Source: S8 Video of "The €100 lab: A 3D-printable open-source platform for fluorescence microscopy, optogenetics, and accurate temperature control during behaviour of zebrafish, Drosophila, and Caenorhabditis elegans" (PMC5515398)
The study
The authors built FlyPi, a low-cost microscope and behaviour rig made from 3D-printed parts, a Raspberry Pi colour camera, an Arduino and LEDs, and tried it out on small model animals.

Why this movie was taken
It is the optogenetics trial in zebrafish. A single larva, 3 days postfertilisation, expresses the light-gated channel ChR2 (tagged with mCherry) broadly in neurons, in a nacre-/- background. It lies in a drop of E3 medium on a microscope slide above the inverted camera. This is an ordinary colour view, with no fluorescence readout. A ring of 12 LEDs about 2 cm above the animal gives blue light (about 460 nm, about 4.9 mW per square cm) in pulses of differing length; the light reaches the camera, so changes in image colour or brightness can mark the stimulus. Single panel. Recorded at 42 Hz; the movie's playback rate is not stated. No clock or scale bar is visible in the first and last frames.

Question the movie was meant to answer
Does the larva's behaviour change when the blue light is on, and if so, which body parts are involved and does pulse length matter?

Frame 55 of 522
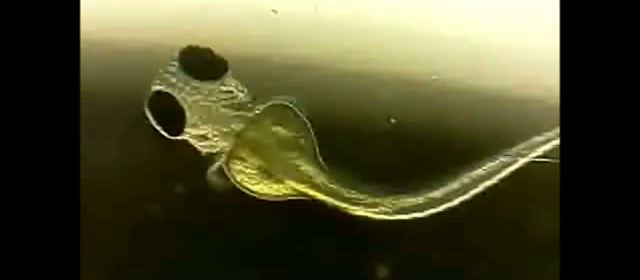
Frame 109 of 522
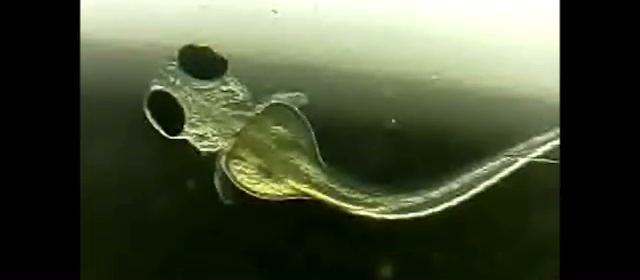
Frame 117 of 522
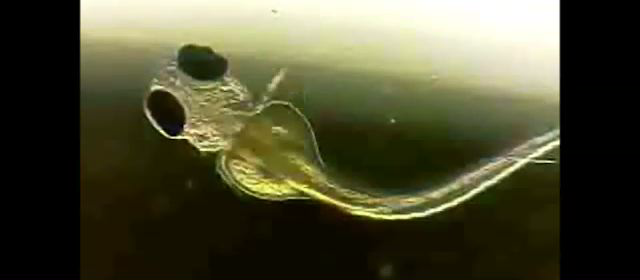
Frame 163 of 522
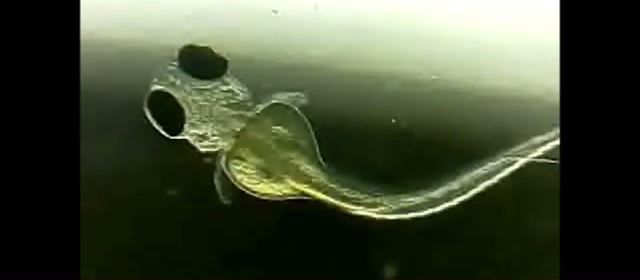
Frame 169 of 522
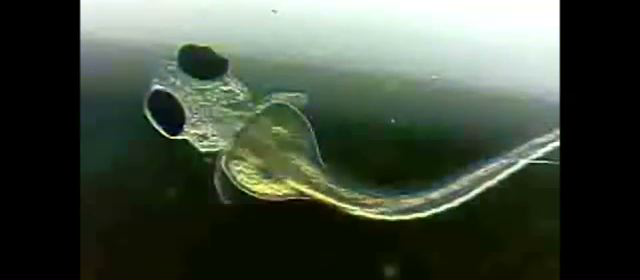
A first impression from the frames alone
Delay from light onset to first fin stroke grows at every success. Seen: the first fin movement came about 4, 6, 7, 11 and 71 movie frames after light onset (about 0.10, 0.14, 0.17, 0.26 and 1.7 s if 42 Hz applies). The 9-frame fifth pulse failed although the 6-frame second pulse worked, and the fifth pulse was shorter than the 11-frame delay of the next success. Inference: the light sums toward a start threshold that rises with repetition, so the pulse length needed to evoke a bout depends on history. ChR2 desensitisation, synaptic depression, habituation and visual adaptation could all do this. It would also mean that pulse length and trial order are confounded in this protocol.

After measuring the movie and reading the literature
Fin response to light slowed over repeats
In one light-sensitive zebrafish larva, fin beating began slightly later after each of four blue pulses that worked (of six), and a longer pulse failed where shorter ones had worked; a much longer delay on the seventh pulse is doubtful because the blue in the image jumped just before the fish moved.

The tests that would decide this, repeated identical pulses, shuffled order, more larvae, non-expressing siblings and an independent light record, cannot be run on this movie. What follows is one larva and seven pulses.

I timed light from background blue and fin onset from structural change at the upper pectoral fin, then checked frames by eye. The first reader's counts hold: pulses of 6, 6, 3, 8, 9, 28 and 130 frames gave first strokes after 4, 6, none, 7, none, 11 and 71 frames. Movement preceded light-off in four of five responses, so these are not light-off responses.

The seconds do not hold. The 42 Hz data were down-sampled fourfold for the plot, and matching Fig 5D to the movie gives about 14.5 movie frames per second. Delays are nearer 0.3, 0.4, 0.5, 0.8 and 5 s.

The last value should not be joined to the others. In the long pulse, blue in the dark background faded as white balance adapted, then nearly doubled at frames 440-446, well above what white balance predicts, with green up and red down, as at LED onset. The fin moved at 446. Either the light changed or the camera did. If the light brightened, the delay was 2-6 frames, like the others. That bout also recruited the tail, and a spontaneous start cannot be excluded.

Without it, four of four delays rise: 4, 6, 7, 11. The chance of that order is 1/24, and early steps are near frame precision. More telling, the one 9-frame pulse evoked nothing although both earlier 6-frame pulses had worked. By the figure's scale that is about 0.6 s against 0.4 s, which sits badly with the statement that stimuli over 500 ms reliably evoke bouts. Fig 5D stops at the fourth trial.

Fatigue is my preferred reading of pulses 1-6, at about 0.4. Two measurements go against it: the failed pulse followed the longest dark gap (66 frames), and apparent blue at onset falls across pulses, perhaps only by white balance. Chance variation near threshold is almost as likely. ChR2-evoked locomotor output is already known to decline with repetition in larval zebrafish (PMC7995545), as fewer bursts per stimulus; ChR-evoked latency depends on intensity for some opsins (PMC10435232). What is new is only the onset-delay form, in one fish. Desensitisation, depression and refractoriness cannot be separated, and the first reader is right that pulse length and order are confounded.

Other movies do not test it: S9 has one pulse, and S10 is saturated at onset with no monotone trend.

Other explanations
(a) Chance variation around a near-threshold stimulus, about 0.35. For: four usable values, 1-3 frame steps, and threshold fluctuation alone could give the one failure at 9 frames. Against: strict order (1/24) and the failure fits the order.
(b) Stimulus not constant, about 0.2 overall and the leading account of the 71-frame value (about 0.45 for that value). For: blue in dark areas nearly doubles at 440-446 just before the stroke at 446, beyond the white-balance prediction; a late brightening would make that delay 2-6 frames. Onset blue also falls over pulses. Against: camera auto colour, exposure or codec changes can mimic both; no independent light record.
(c) Final bout spontaneous or a slow visual/photomotor arousal, about 0.3 for that bout. For: it recruits tail and body, unlike the others; zero starts in roughly 250 quiet dark frames still allows up to about 1.2% per frame, so a chance start within 71 frames is not excluded (inference). Against: authors report no response in ChR2-negative animals, data not shown.
(d) Response to light-off, rejected: movement precedes light-off in 4 of 5 responses (pulses 1, 4, 6, 7); pulse 2 coincides with it.
(e) Frame repeat or codec delay making the trend, under 0.05: fins update frame by frame in bouts.

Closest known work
Nearest, opened in part: PMC7995545. Repeated 10-s blue light on vglut2a:ChR2(H134R) spinalised larvae reduces bursts per stimulus, eased by longer intervals, ascribed to ChR2 desensitisation and synaptic depression. Same: the opsin variant in zebrafish, locomotor decline with repetition. Differs: fictive tail bursts in spinal fish, stimuli minutes apart, no onset delay found in the passages read. Left as new: onset delay and pulse-length threshold of pectoral fin bouts in an intact larva, in one animal.
PMC10435232 (opened in part): 3-dpf V2a ChR larvae, six consecutive 100-ms trials; latency measured and intensity-dependent for GtCCR4 and KnChR, which supports rival (b). Differs: tail, hindbrain light; no trial-order trend in the passages read.
PMC3281131 (not opened): pectoral fin kinematics in escape and prey capture; no optogenetics in its title or opening.

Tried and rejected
Slow tail bend during pulse 7 before the fins: profile correlation gave about -2.3 px at x 420-440, but edge tracking gave -0.8 px at x 390 and no consistent shift further back; not trusted. Left-fin decorrelation too noisy in the dark background; the upper fin was used, both checked by eye. Fin beat rate (3-4 frames per cycle) may be aliased and was not used. A linear gain/offset fit to separate LED light from white balance was not gain-pure, so an empirical dark-versus-bright blue regression was used (its residuals in BM, sd 5-9, are large, and observed blue already exceeded prediction by about 10-15 from frame 418). Single-frame blue dips (377, 396, 415, 434) left the free background strip unchanged at 377 and 434 and are treated as codec artefacts.

